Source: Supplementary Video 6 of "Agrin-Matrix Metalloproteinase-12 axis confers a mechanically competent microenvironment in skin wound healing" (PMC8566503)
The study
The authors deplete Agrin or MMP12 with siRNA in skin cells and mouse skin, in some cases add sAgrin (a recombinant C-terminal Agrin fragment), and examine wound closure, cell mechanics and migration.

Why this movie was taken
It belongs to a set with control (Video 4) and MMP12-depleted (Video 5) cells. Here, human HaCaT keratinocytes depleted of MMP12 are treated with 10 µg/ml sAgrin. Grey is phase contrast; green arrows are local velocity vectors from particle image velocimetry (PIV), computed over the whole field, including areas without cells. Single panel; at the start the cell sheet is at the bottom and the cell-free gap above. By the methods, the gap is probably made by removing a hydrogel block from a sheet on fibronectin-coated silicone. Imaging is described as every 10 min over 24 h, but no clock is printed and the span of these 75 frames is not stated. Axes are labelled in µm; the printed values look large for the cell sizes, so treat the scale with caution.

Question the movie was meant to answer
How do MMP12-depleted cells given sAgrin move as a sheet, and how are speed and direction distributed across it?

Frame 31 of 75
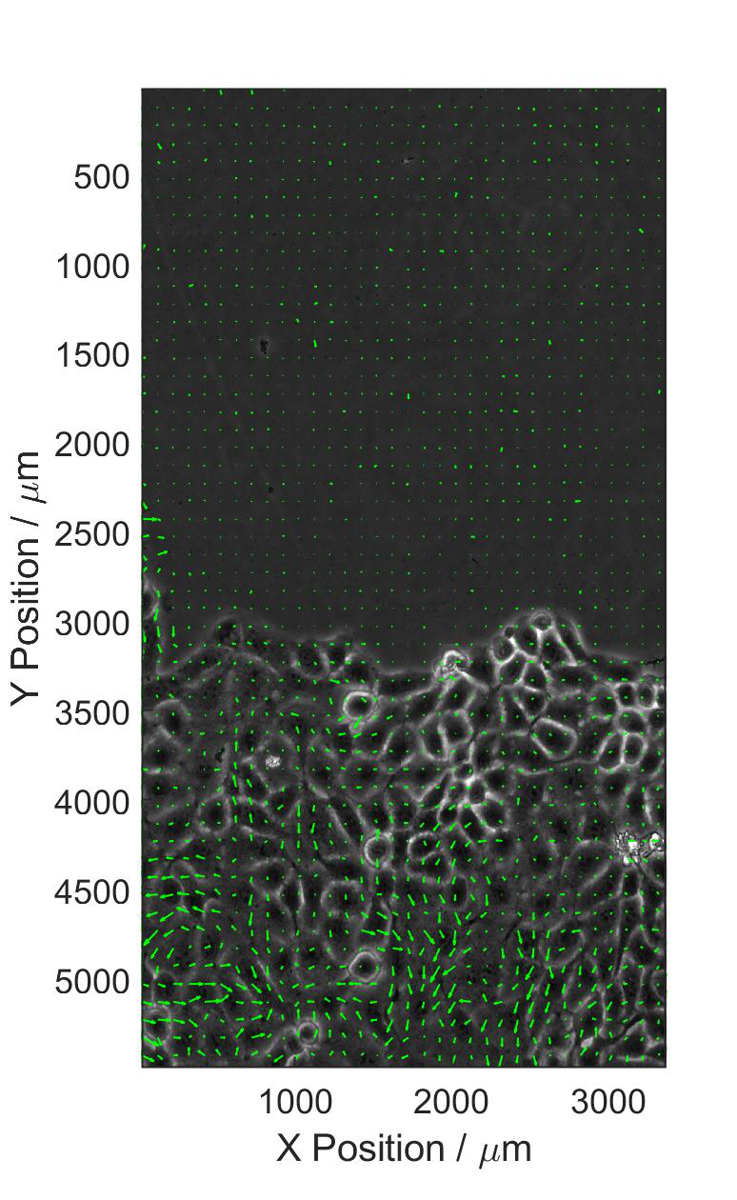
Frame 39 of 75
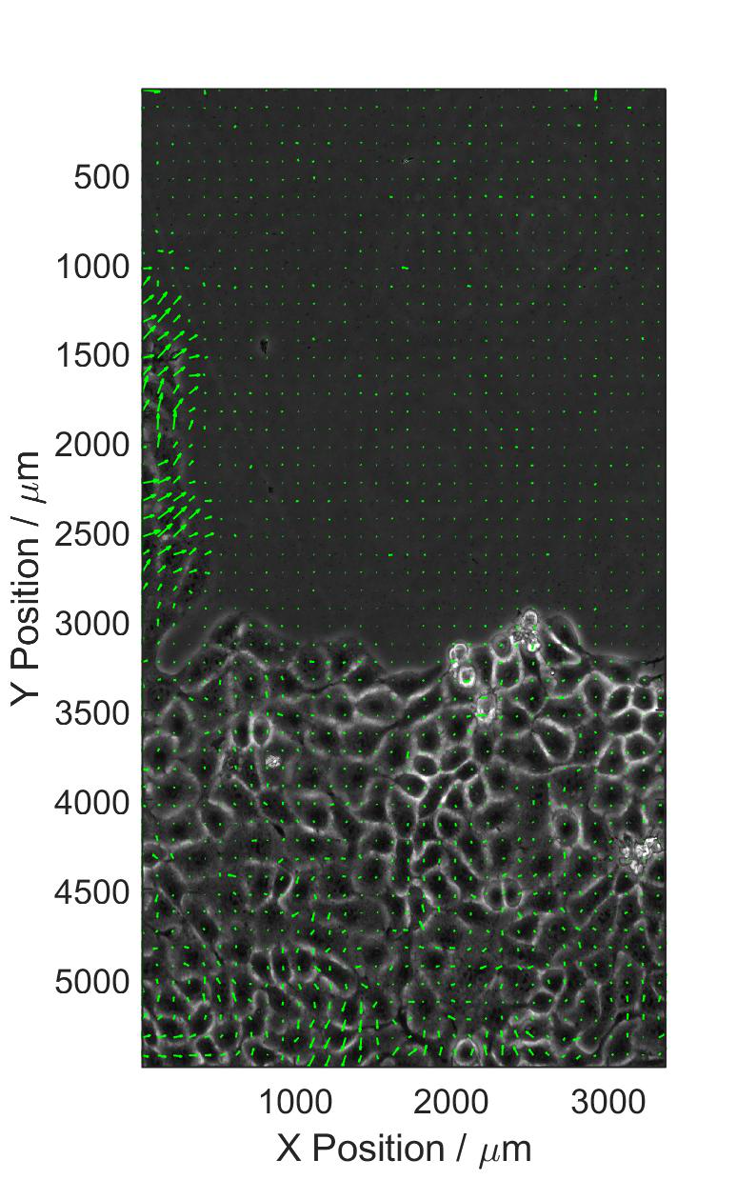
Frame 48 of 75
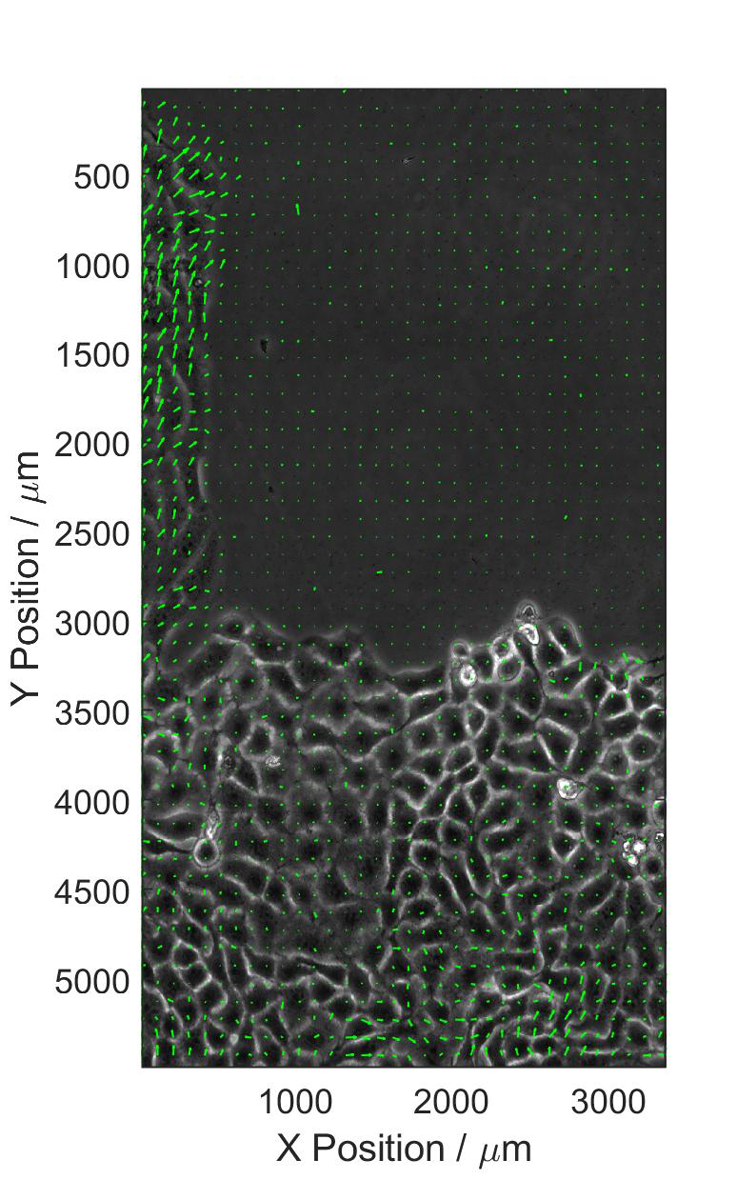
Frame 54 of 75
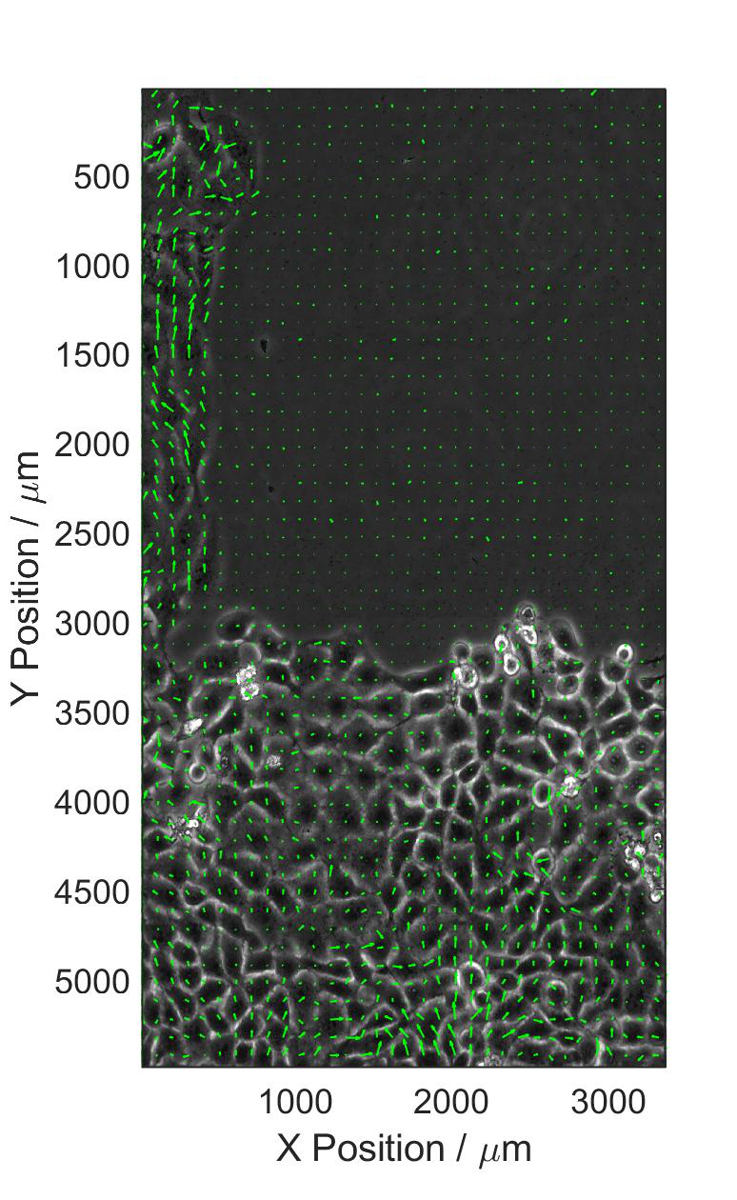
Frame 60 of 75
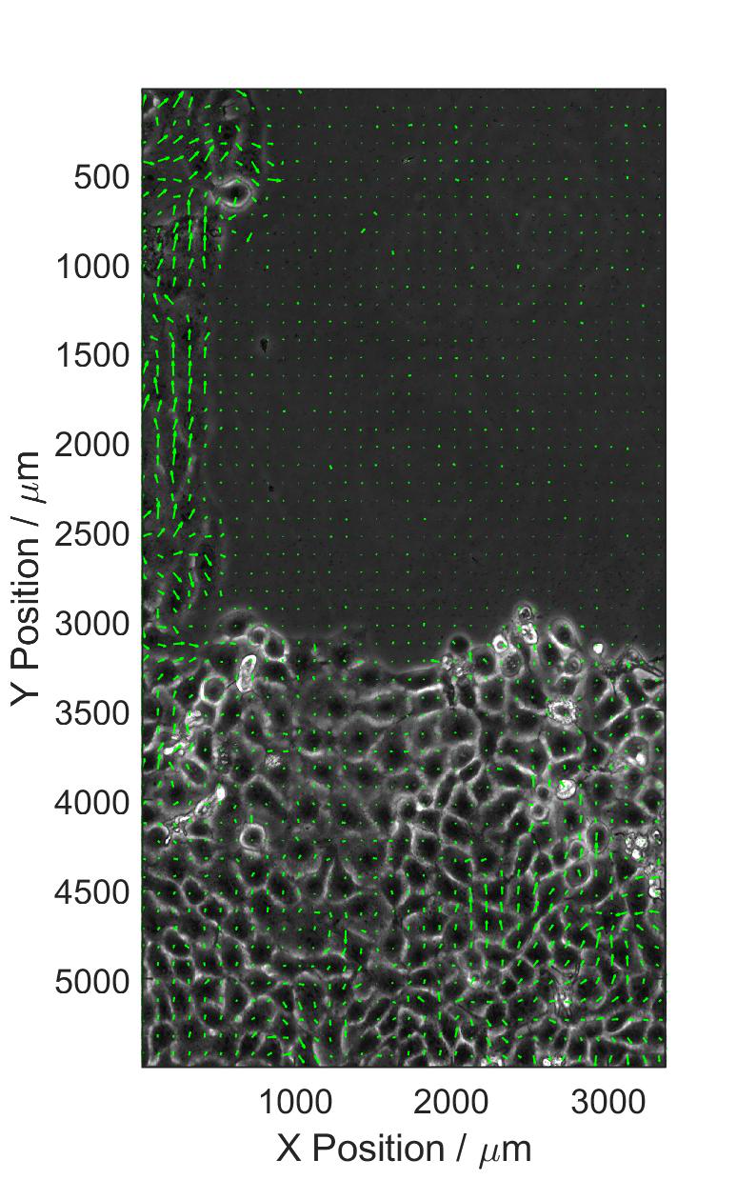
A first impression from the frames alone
One long aligned stream invades beside a margin that stays nearly static. Seen: from about frame 27, edge cells advance many cell lengths with shared direction, while the main front keeps its two shallow lobes and never follows. All cells received the same nominal siRNA and sAgrin. Inference: the difference may lie in local state, such as uneven MMP12 knockdown, uneven sAgrin binding, weaker adhesion or a leader group. The stream may also start outside the field, from a neighbouring margin. A response split between two states would be hidden by a field-averaged speed.

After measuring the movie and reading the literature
Off-field cell stream passes a stalled edge
A band of skin cells enters from outside the picture and moves past a wound edge that has stopped; a similar band appears in one of two movies of poorly migrating cells given no added Agrin, so the treatment is not needed to explain it.

What cannot be tested comes first. There is one field per condition, no label for MMP12 or sAgrin, and no view outside the frame. The cause of the stream, and of the stalled edge, is therefore unknown.

The movie was made to show how keratinocytes lacking MMP12 move when given sAgrin. The first reader saw a long aligned stream beside a nearly static margin. Both are visible. In the kymograph the margin creeps forward for about 15 frames, then stays flat to frame 73. Along the left border a band of elongated cells climbs about 24 pixels per frame between frames 33 and 49, and its visible area grows from zero to about 56,000 pixels. Arrow density agrees, apart from early margin activity and an unreliable frame 73.

The origin needs correcting. The stream first appears at the frame line at frames 26-31, and a cleft separates it from the nearest visible lobe until they join later. These cells come from outside the picture. Tip speed along the border may be that of an oblique front crossing it, not of any cell. The lower right side of the stream nearly stops while its top broadens; width higher up is noisy.

Sibling movies narrow the cause without settling it. Agrin-depleted cells without sAgrin show a flat margin and a stream climbing the right border. That is a different knockdown. The matched condition, MMP12-depleted cells without sAgrin, shows only a small wedge, which leaves room for sAgrin to enlarge a stream. In the two controls and the Agrin rescue the whole front advances, so no stalled edge exists to pass. A clear stream thus occurs in 2 of 3 stalled-margin movies, one of them without sAgrin.

I conclude that an off-field section of wound edge moved past a stalled section, with no need for sAgrin (about 0.75). The block is 1.2 cm wide, so the edge extends far beyond the field. Crowding, patchy substrate and uneven knockdown remain open.

The passages I read do not mention the stream. Fig. S9m gives about 33, 7 and 12 micrometres per hour for control, depleted, and depleted plus sAgrin; its still appears to precede the stream (by eye). If later frames were averaged, the stream could raise the last value, but I found no statement of which were used. Selective leader advance is known (PMC6110746, abstract only); the nearest paper opened, PMC6747784, covers assay variation. What is left is an ordinary behaviour in a new setting.

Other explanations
These overlap, so the probabilities do not sum to one.
1. Ordinary leader-led finger from the same margin just outside the frame (a sub-case of the best explanation). FOR: elongated aligned cells, broadening tip. AGAINST: no measurement; source unseen. About 0.5.
2. Patchy substrate or block-edge damage stops the main margin. FOR: it stops near its starting line while cells crowd behind it, and the lower right side of the stream also stops. AGAINST: stream cells occupy ground directly in front of the left part of the margin; the authors say the block avoids removing ECM. No substrate image. About 0.25 as a contributor.
3. Uneven MMP12 knockdown or escaped cells. FOR: siRNA uptake is often uneven (established knowledge). AGAINST: no direct evidence; no label in the movie, so untested. About 0.2.
4. sAgrin causes or enlarges the stream. FOR: the stream is large here and only a weak wedge in matched siMMP12 without sAgrin (Video 5). AGAINST: Video 2 has a clear stream without sAgrin. One field each. About 0.12.
5. PIV, drift or splice artefact. AGAINST: cells are visible in phase contrast, and a debris speck in the gap stays in place as the stream moves. Below 0.02.

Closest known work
Nearest paper OPENED: PMC6747784 (by keyword), a barrier wound assay; says scratching can damage coatings and add variation, and that coating changes closure rate. Same: assay causes of varying closure. Differs: fibroblasts; no stream passing a stalled edge in the passages read.
Nearest by topic, NOT opened (abstract openings only): PMC6110746, leaders emerge selectively at an epithelial wound margin through follower mechanics, with limited territory. Same: only part of a margin leads. Differs: no Agrin or MMP12.
PMC11023636 (not opened): PIEZO1 and leader formation in keratinocytes; different perturbation.
PMC4309897 (not opened): closure over non-adherent gaps; relevant to the substrate rival.
PMC7283219 (not opened): variable, transient jamming in corneal sheets.
Left as new: only the occurrence in Agrin- or MMP12-depleted HaCaT sheets, which these searches did not find described.

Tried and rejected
Texture segmentation of the whole sheet failed twice on compression and arrow noise. The third version was used only for the stream; its margin values are clamped. Kymographs were used for the margin; the same kymograph detects the steady front advance in Video 3, a positive control. Origin in the visible left lobe was rejected because of the cleft. A strict need for sAgrin was rejected because of Video 2; an added effect of sAgrin was not rejected. Absolute speed was not calculated because the axes look inflated.

